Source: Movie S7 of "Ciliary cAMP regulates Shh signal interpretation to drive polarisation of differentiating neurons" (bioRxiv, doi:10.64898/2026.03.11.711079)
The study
The authors film newborn neurons in slices of living chick embryo spinal cord (neural tube) and ask how signalling in the primary cilium, including the Shh pathway proteins Smo and GPR161 and the messenger cAMP, relates to neuronal differentiation.

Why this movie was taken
It is the drug-treated case, paired with a DMSO carrier control filmed separately. The slice is in medium containing 20 µM SAG, a Smoothened agonist. Cells were electroporated with cilium-targeted cADDis (green), a cAMP sensor that gets dimmer as cAMP rises, and mKate2-GPI (magenta), which labels cell membranes; Neurogenin-2 was added to promote neuronal differentiation. Top panel: both channels merged; bottom panel: cADDis alone, same field. Widefield fluorescence, 40x; stacks of 40 to 50 planes 1.5 µm apart. The printed clock, read as hours:minutes, runs from 1:50 to 6:20, about 10 min per frame. No scale bar is visible in the frames seen.

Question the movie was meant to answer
With SAG present, does the green sensor signal in the cilium of a differentiating neuron change over time, and if so when and in which direction?

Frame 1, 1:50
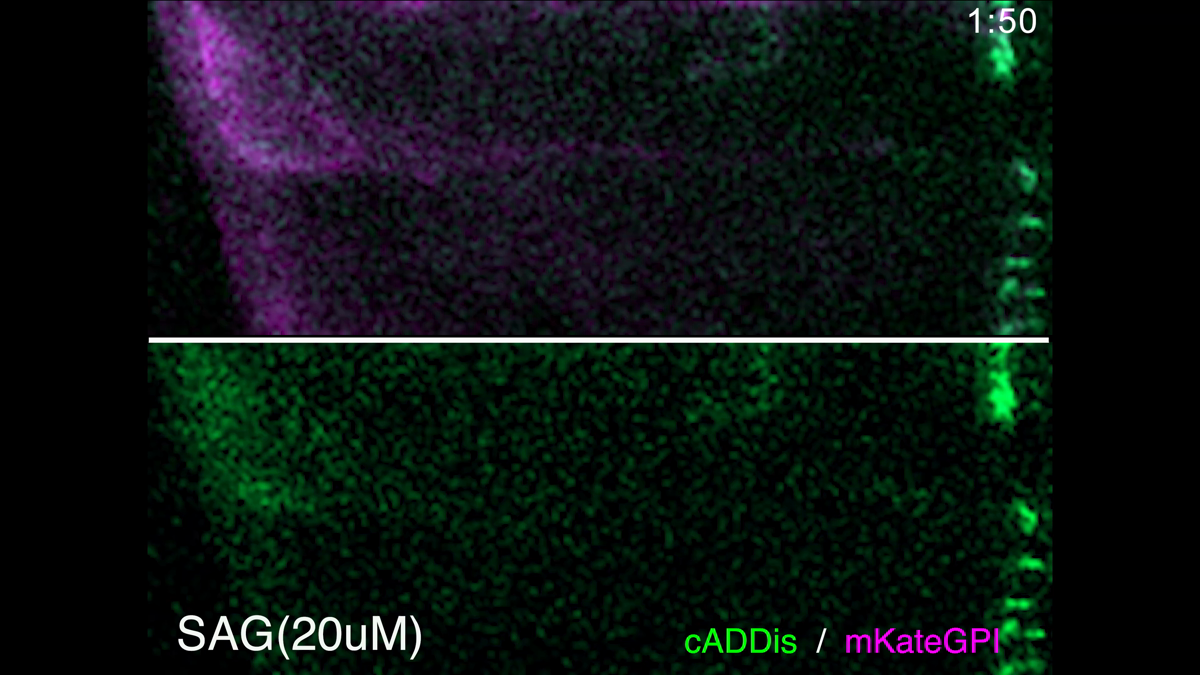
The slice holds a newborn neuron still stretched across the neural tube wall. Its membrane label (mKate2-GPI) is strongest near the basal, outer edge, where its soma probably lies, and a thin apical process runs from there toward the ventricle. At the ventricular surface, a row of short, bright cADDis-positive structures marks what are most likely the cilia of neighbouring cells, some crowded into one bright cluster.

In earlier work on chick spinal cord, differentiating neurons pinch off their apical tip with most of the ciliary membrane, but usually keep a small Arl13b-positive remnant at the process tip, which elongates into a remodelled cilium during withdrawal [PMC7252506]. A cilium handles Shh by balancing GPR161, which keeps cAMP high, against Smo, whose activation favours GPR161 exit and lower cAMP. SAG activates Smo directly, so the test is whether the neuron's cilium responds: falling cAMP should brighten cADDis, rising cAMP should dim it. Sensor amount, cilium length and focus also affect brightness.

At 1:50 the process fades out just short of the ventricular row, at a faintly brighter tip, so this neuron has probably already detached, though that step is not seen. cADDis at the tip barely exceeds background: a cilium there may be absent, very small, or dimmed by high cAMP. The ventricular cilia show that the sensor is readable in this slice.

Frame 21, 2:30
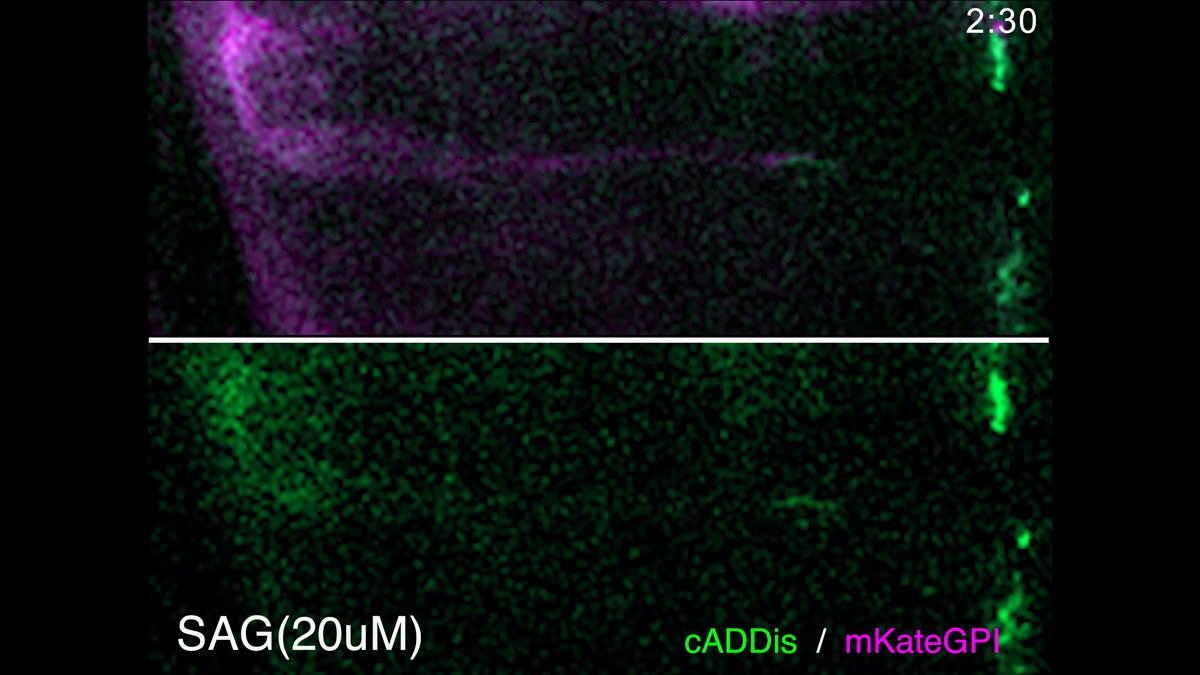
The neuron now carries a readable cilium at the end of its withdrawing apical process. A short cADDis-positive rod first shows at the membrane tip at 2:00, and by 2:10 it is a curved filament about twice as long; it persists through 2:30 at similar length, bending and straightening as it projects ahead of the membrane toward the ventricle. From 1:50 to 2:30 the tip backs away from the ventricular surface, widening the gap, which strengthens the earlier reading that this neuron has detached. The process stays continuous with the basal region, so this is retraction rather than breakage.

The filament is most likely the remodelled cilium growing from the remnant that such neurons keep after abscission, though neither Arl13b nor the centrosome is labelled here. Its appearance could reflect elongation, sensor entering the ciliary membrane, falling cAMP, or better focus, so it is not yet evidence of a SAG response. Once at full length it shows no clear further brightening and remains much dimmer than the ventricular cilia. That leaves 2:10–2:30 as a low starting level against which later change can be judged.

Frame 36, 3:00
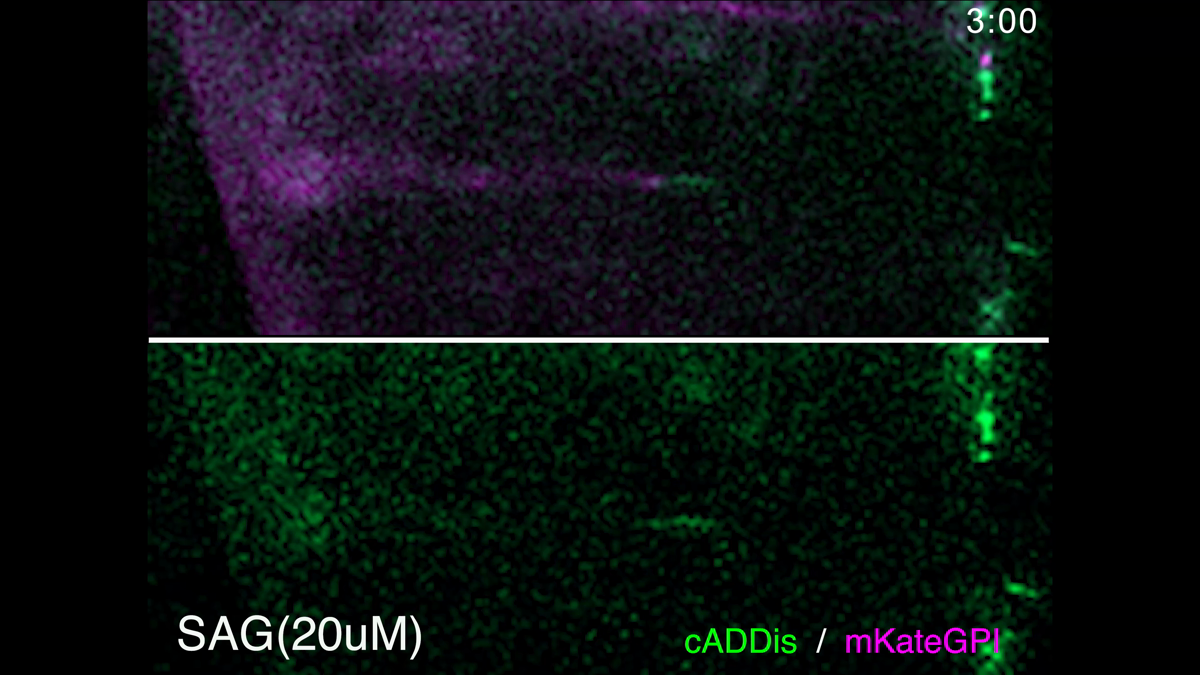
The neuron keeps withdrawing its apical process and carries its cilium with it. Between 2:30 and 3:00 the membrane-labelled tip moves steadily toward the soma, with perhaps its longest step in the last 10 minutes, and the process shortens by roughly a quarter. The soma stays near the basal edge, so the process itself is shortening rather than the whole cell moving, probably through actomyosin contraction and microtubule remodelling, neither of which is labelled.

The cADDis filament stays at the leading end, pointing back toward the ventricle, and now projects clearly beyond a compact mKate2-GPI spot. That spot may be membrane gathered at the ciliary base as the tip retracts. Persistent attachment during retraction supports a true cilium rather than a shed fragment.

The filament fades slightly at 2:50 and recovers by 3:00 with similar length, which is within noise or focus variation. The sensor therefore shows no sustained cAMP change yet, despite SAG.

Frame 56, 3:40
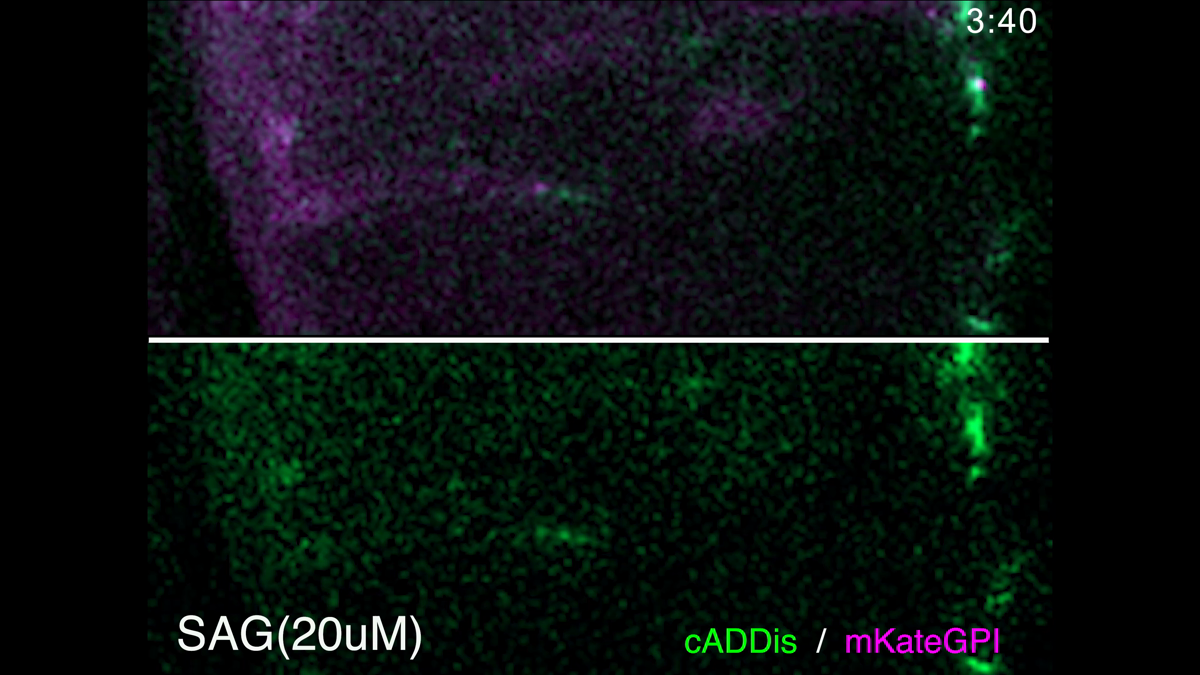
The neuron keeps withdrawing its apical process, but the retraction is slowing. The membrane tip covers its largest step by 3:10, smaller ones to 3:30, and hardly moves by 3:40, leaving the process about a third shorter than at 3:00. The tip may be nearing the soma's final territory, or pulling force may be easing; neither is resolved here. The cilium stays attached at the tip and still points toward the ventricle.

The ciliary cADDis signal becomes clearly brighter at 3:10 and 3:20, about double per unit length, then weakens by 3:30 and is close to its 3:00 level by 3:40. The filament also looks shortest when bright and longer again as it dims, but tilting alone does not account for the change, because the signal summed over the whole cilium rises too, by roughly a half at 3:10. A brief fall in cAMP, more sensor in the cilium, or the whole cilium coming into one focal plane could do this. The crowded ventricular cilia show no matching rise and fall, arguing against a slice-wide effect. No lasting cAMP decrease under SAG is evident yet.

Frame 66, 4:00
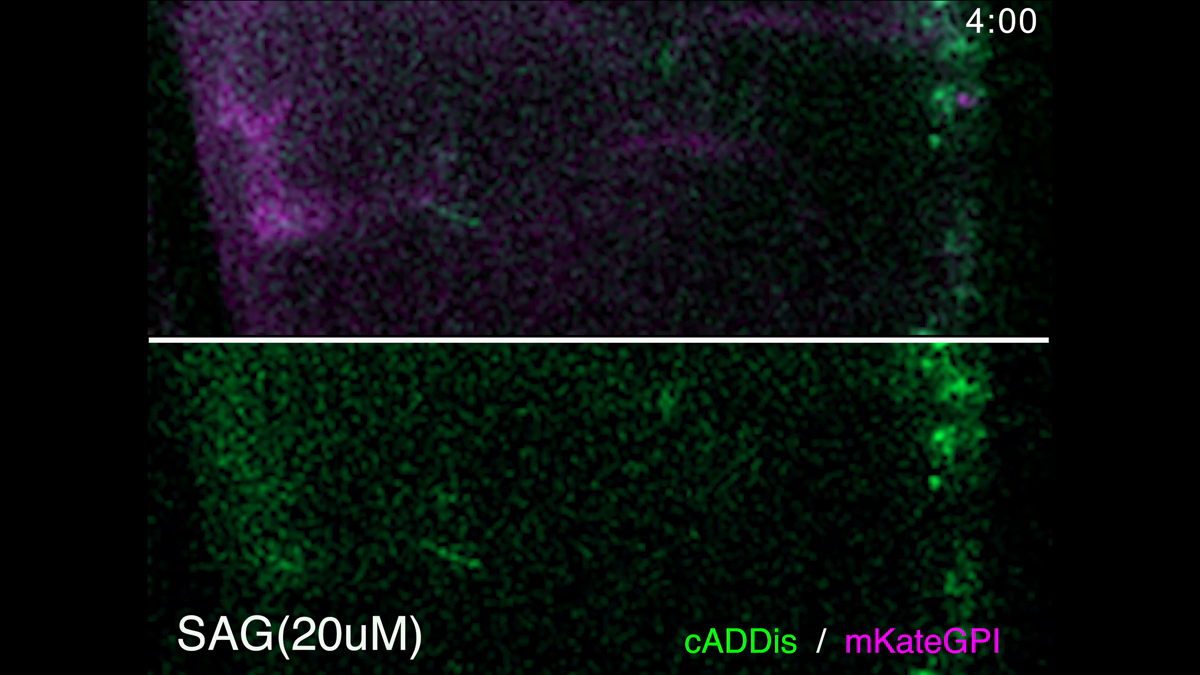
The neuron resumes withdrawing its apical process after the pause. The ciliary base takes its longest step between 3:40 and 3:50 and a nearly comparable one by 4:00. The whole slice drifts basally over this time, but only by a small fraction of each step, so the tip really advances through the tissue in both intervals. The process is now roughly 40% shorter than at 3:40, so the slowdown noted then was a pause rather than the end of retraction. One such pause suggests that pulling is intermittent or that a local adhesion let go, though neither is labelled. A faint sideways membrane spur beside the ciliary base at 3:50, weaker by 4:00, may be membrane reshaping at the tip.

The cilium stays attached and keeps a similar length, still pointing broadly toward the ventricle but swinging to a steeper angle. Its cADDis signal is crisp at 3:50, then moderately dimmer at 4:00. The ventricular cilia are weaker at both times than at 3:40 and more diffuse at 4:00, so focus loss is as plausible as rising cAMP. No sustained brightening under SAG is visible yet.

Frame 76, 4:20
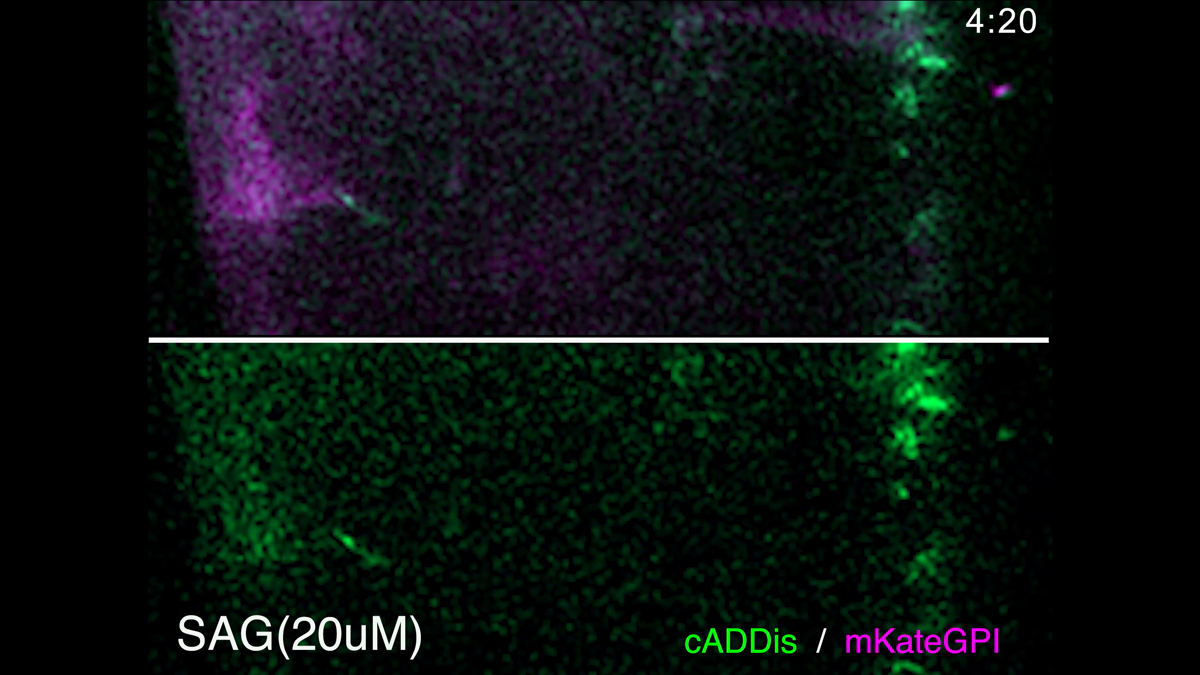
The neuron withdraws its apical process at a fairly even pace through 4:10 and 4:20, with no further pause. Even after allowing for the slice's basal drift, the tip advances toward the soma, and the process ends up roughly half as long as at 4:00. The cilium now sits only a short distance from the cell body, still pointing back toward the ventricle. Membrane label also stretches along the basal edge beside the soma at 4:20, perhaps from cell-body reshaping, early axon growth or an overlapping neighbour.

The ciliary cADDis signal stays weak at 4:10, then brightens at 4:20, mainly in the half nearest the base, where it meets the process membrane; the distal half remains dim. Falling cAMP could contribute, but so could sensor gathered at the base. Some ventricular cilia also look crisper at 4:20, making improved focus another explanation. One brighter time point, after the transient at 3:10–3:20, does not yet establish a SAG response.

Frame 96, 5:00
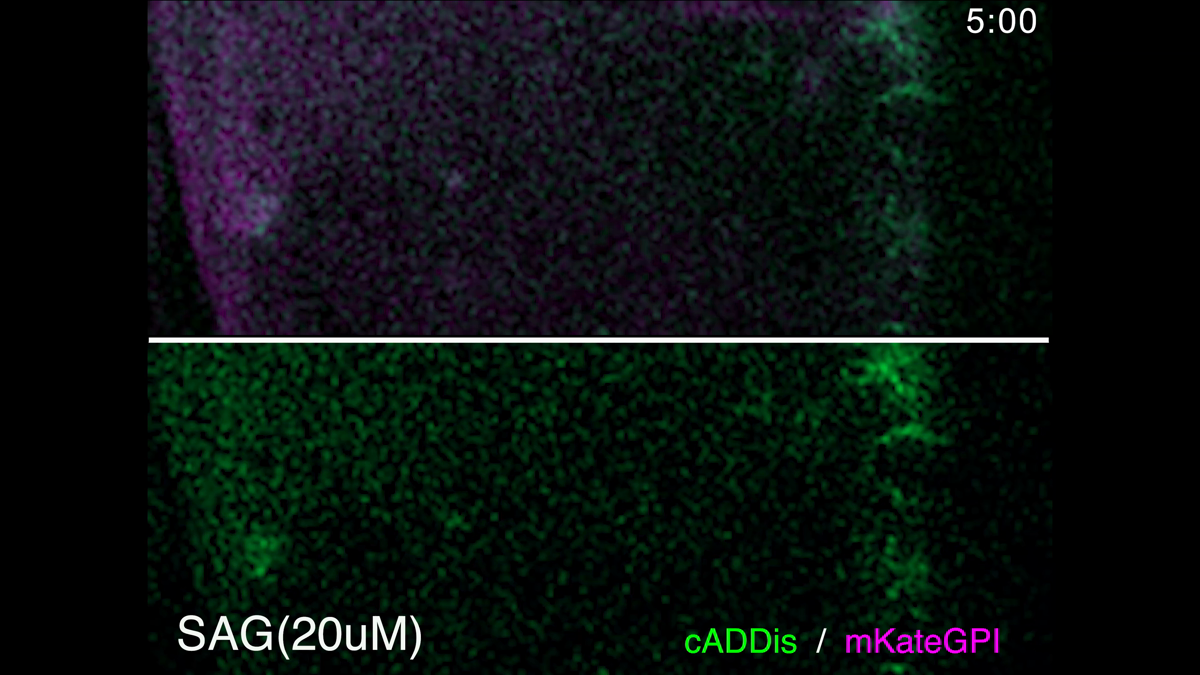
The neuron finishes withdrawing its apical process and brings its cilium to the cell body. The remaining stub is mostly absorbed by 4:30, and by 4:40 the cilium arises directly from the ventricle-facing side of the soma. The membrane label there looks more compact at 4:40, as if the cell is rounding up. The extension seen along the basal edge at 4:20 fades by 4:40 but a similar streak shows again at 4:50, so it comes and goes and could belong to the cell or a neighbour; it gives little support for early axon growth.

The 4:20 brightening does not last: the ciliary cADDis signal is weak at 4:30 and 4:40. At 4:50 the cilium becomes clearly brighter, but also shorter and hooked against the soma. Ventricular cilia do not brighten with it, so the change is local. The signal summed over the cilium recovers only to about its 4:10–4:20 level, so packing the sensor into less area could account for much of the local brightness, and falling cAMP remains possible. By 5:00 the signal is a diffuse patch at the soma, and ventricular cilia are blurred too, so focus loss prevents reading this as rising cAMP or cilium loss. A sustained SAG response remains unproven.

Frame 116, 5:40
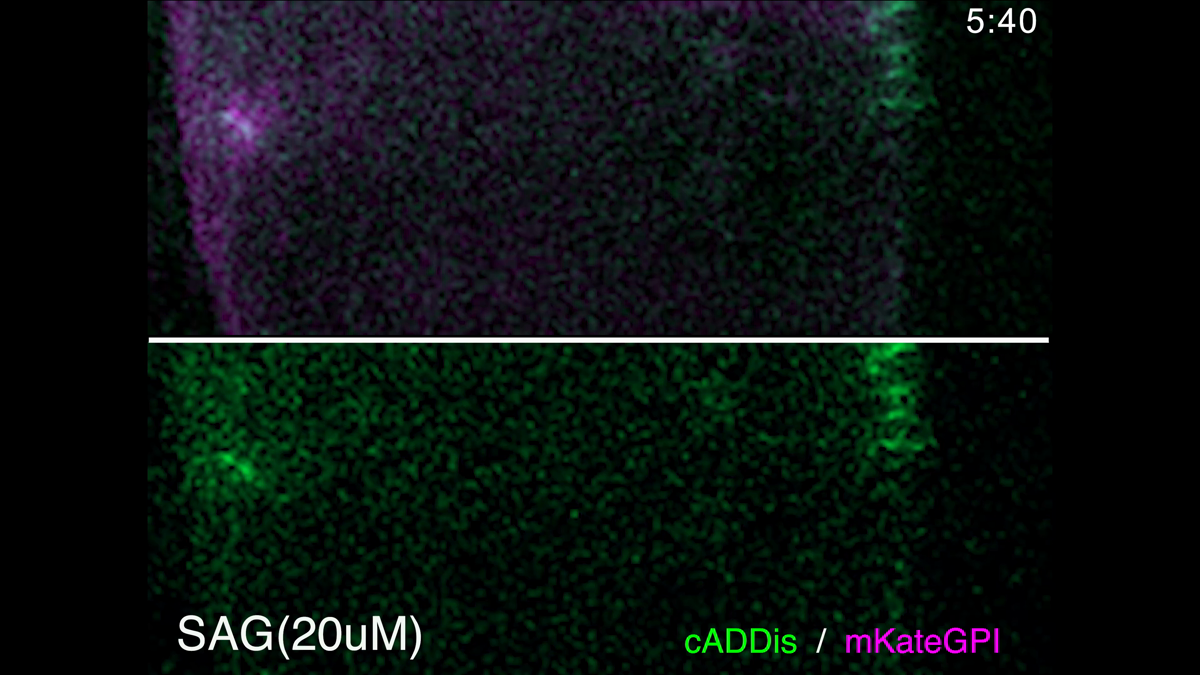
The neuron, now without its apical process, reorganises at the basal edge while keeping its cilium. At 5:10 the filament reappears crisply, confirming that the patch at 5:00 was defocus rather than cilium loss. Through 5:40 the cilium, and less clearly the compact membrane around it, shift along the basal edge by two to three apparent cilium lengths. The ventricular cilia do not shift with them, so this is probably tangential movement of the soma or of the ciliary base within it, although neighbouring membrane makes the cell outline uncertain. The cilium turns steadily, lying along the trailing flank of the soma by 5:20–5:30, perhaps as its centrosome repositions.

Ciliary cADDis stays locally bright from 5:10 to 5:30, even while ventricular cilia fade at 5:30. This is the longest bright spell so far and does not follow slice-wide focus. However, the cilium now looks only about half as long as it did on the process, and its summed signal is no higher than it was then, so packing into a shorter or tilted cilium fits as well as a local fall in cAMP. At 5:40 the cilium looks bent and dimmer against the soma, but its summed signal does not fall, so that dip is mostly a change of shape.

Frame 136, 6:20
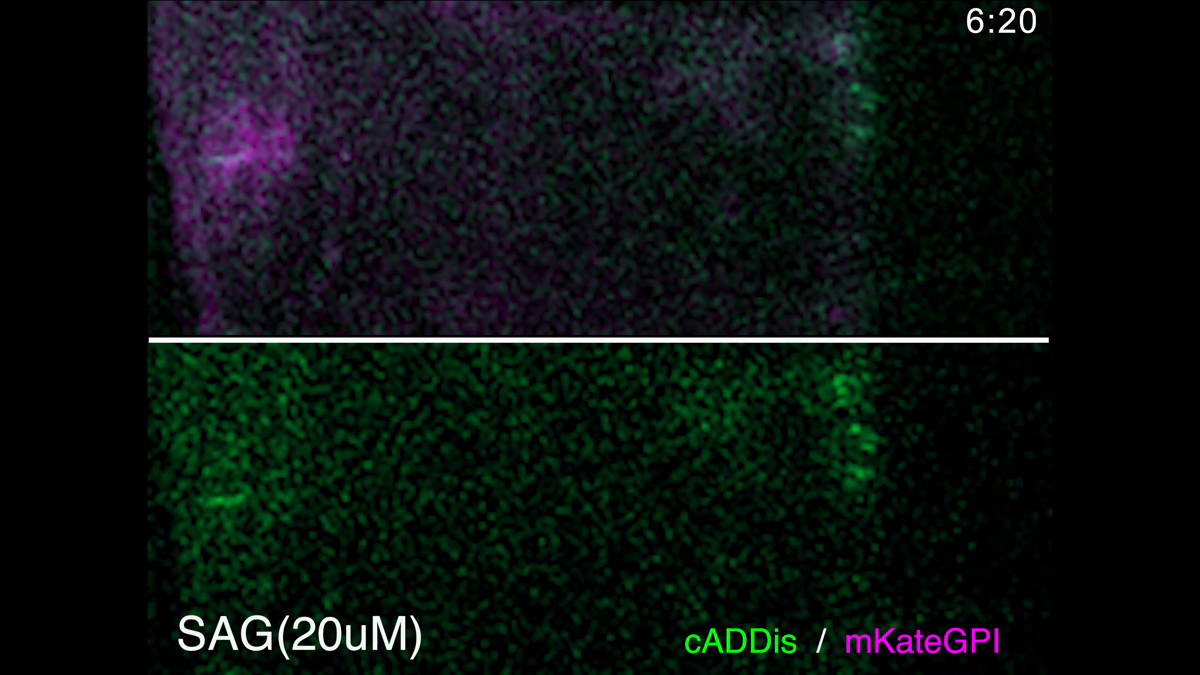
The neuron keeps its cilium at the basal edge and continues to reorient it around a rounded soma. The cilium moves back along the basal edge between 5:50 and 6:00, undoing about a third of its 5:10–5:40 shift, while the tissue around it stays put, so that displacement was not a one-way migration. The membrane label spreads into a broader cell outline by 6:00–6:20. The cilium lies along the same flank of the soma as at 5:30, toward its basal end at 6:00 and 6:20, and swings until it lies roughly along the apicobasal axis at 6:20. Centrosome repositioning or whole-cell rotation could do this; with the base unlabelled, which end is the tip is unknown.

The compact cADDis spot at 5:50 may be a cilium seen end-on. At 6:00 and 6:10 a short rod is bright and outshines the ventricular cilia, reversing the early ranking, partly because those have faded. Bleaching alone would not brighten it. At 6:20 the cilium is thinner, longer and dimmer, yet its summed signal matches 6:00–6:10, so this change is mostly geometry. The late cilium is thus brighter per unit length, as lower cAMP would predict, but it carries no more total signal than during retraction, and the cause stays open.

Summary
The newborn neuron, already separated from the ventricular surface, withdraws its apical process and keeps a primary cilium that may handle Shh signals through ciliary cAMP. At 1:50 its process ends short of the ventricle, so apical detachment probably came before the movie. A short cADDis-positive rod shows at the tip at 2:00 and is a full-length filament by 2:10, probably a cilium remodelled from the remnant such neurons keep after abscission [PMC7252506]. The process then shortens toward a soma near the basal edge, with one pause around 3:40 and steady withdrawal from 3:50. The cilium stays attached, pointing toward the ventricle, and reaches the soma by 4:40. It then turns, shifts along the basal edge until 5:40, moves partly back by 6:00, and lies along the flank of a rounded soma. Ciliary cADDis is low at 2:10–3:00, rises briefly at 3:10–3:20 and 4:20, and is bright at 4:50, 5:10–5:30 and 5:50–6:10. In that late phase the cilium also looks about half as long.

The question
The movie answers partly. Brightness per unit length goes up: it roughly doubles from 2:10–3:00 to the period after retraction, fluctuating and falling again by 6:20. Falling cAMP, the expected effect of Smo activation, would fit. The signal summed over the cilium does not rise with it; it peaks at 3:10–3:20 and later stays within its earlier range. A shorter or tilted cilium holding the same sensor could therefore give much of the late brightness, and dips at 5:40 and 6:20 are mostly changes of shape. Ventricular cilia fade over the movie, which argues against a slice-wide rise. In the separately filmed DMSO control, one neuron's cilium is bright when first seen, fluctuates from 2:40 to 5:40 without a net gain, and fades in the last frames. That contrast points toward a SAG effect, but with one cell each and no cAMP-insensitive reference it cannot establish one. Other work disagrees on the size of the effect: in cultured cells SAG lowered activity of a ciliary PKA reporter in one study [PMC13289941] and left it unchanged in another [PMC13281347].

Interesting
1. The neuron's cilium stays bright per unit length mainly after it reaches the soma, although SAG is in the medium. Its response might wait for Smo: in fixed chick neurons, most early remnants lack Smo and about half of late-retracting cells have it again [PMC7252506]. Confidence is low, because shortening or sensor delivery could do the same. A cAMP-insensitive ciliary reference, tagged Smo and GPR161, and SAG added at different stages would test this.

2. The cilium turns from facing the ventricle to lying along the soma's flank, and its shift along the basal edge partly reverses. This could reflect centrosome repositioning before axon growth, or rotation of the whole cell. The reorientation is fairly secure; its cause is not. Labelled centrosome and nucleus, followed until an axon appears, would separate them.

3. The process withdraws unevenly, pausing near 3:40. Intermittent actomyosin pulling or adhesion release could explain this. Confidence is moderate for the pause, which rests on one 10-minute interval, and low for the mechanism. Faster imaging with myosin and adhesion reporters, plus acute myosin inhibition, would test it.

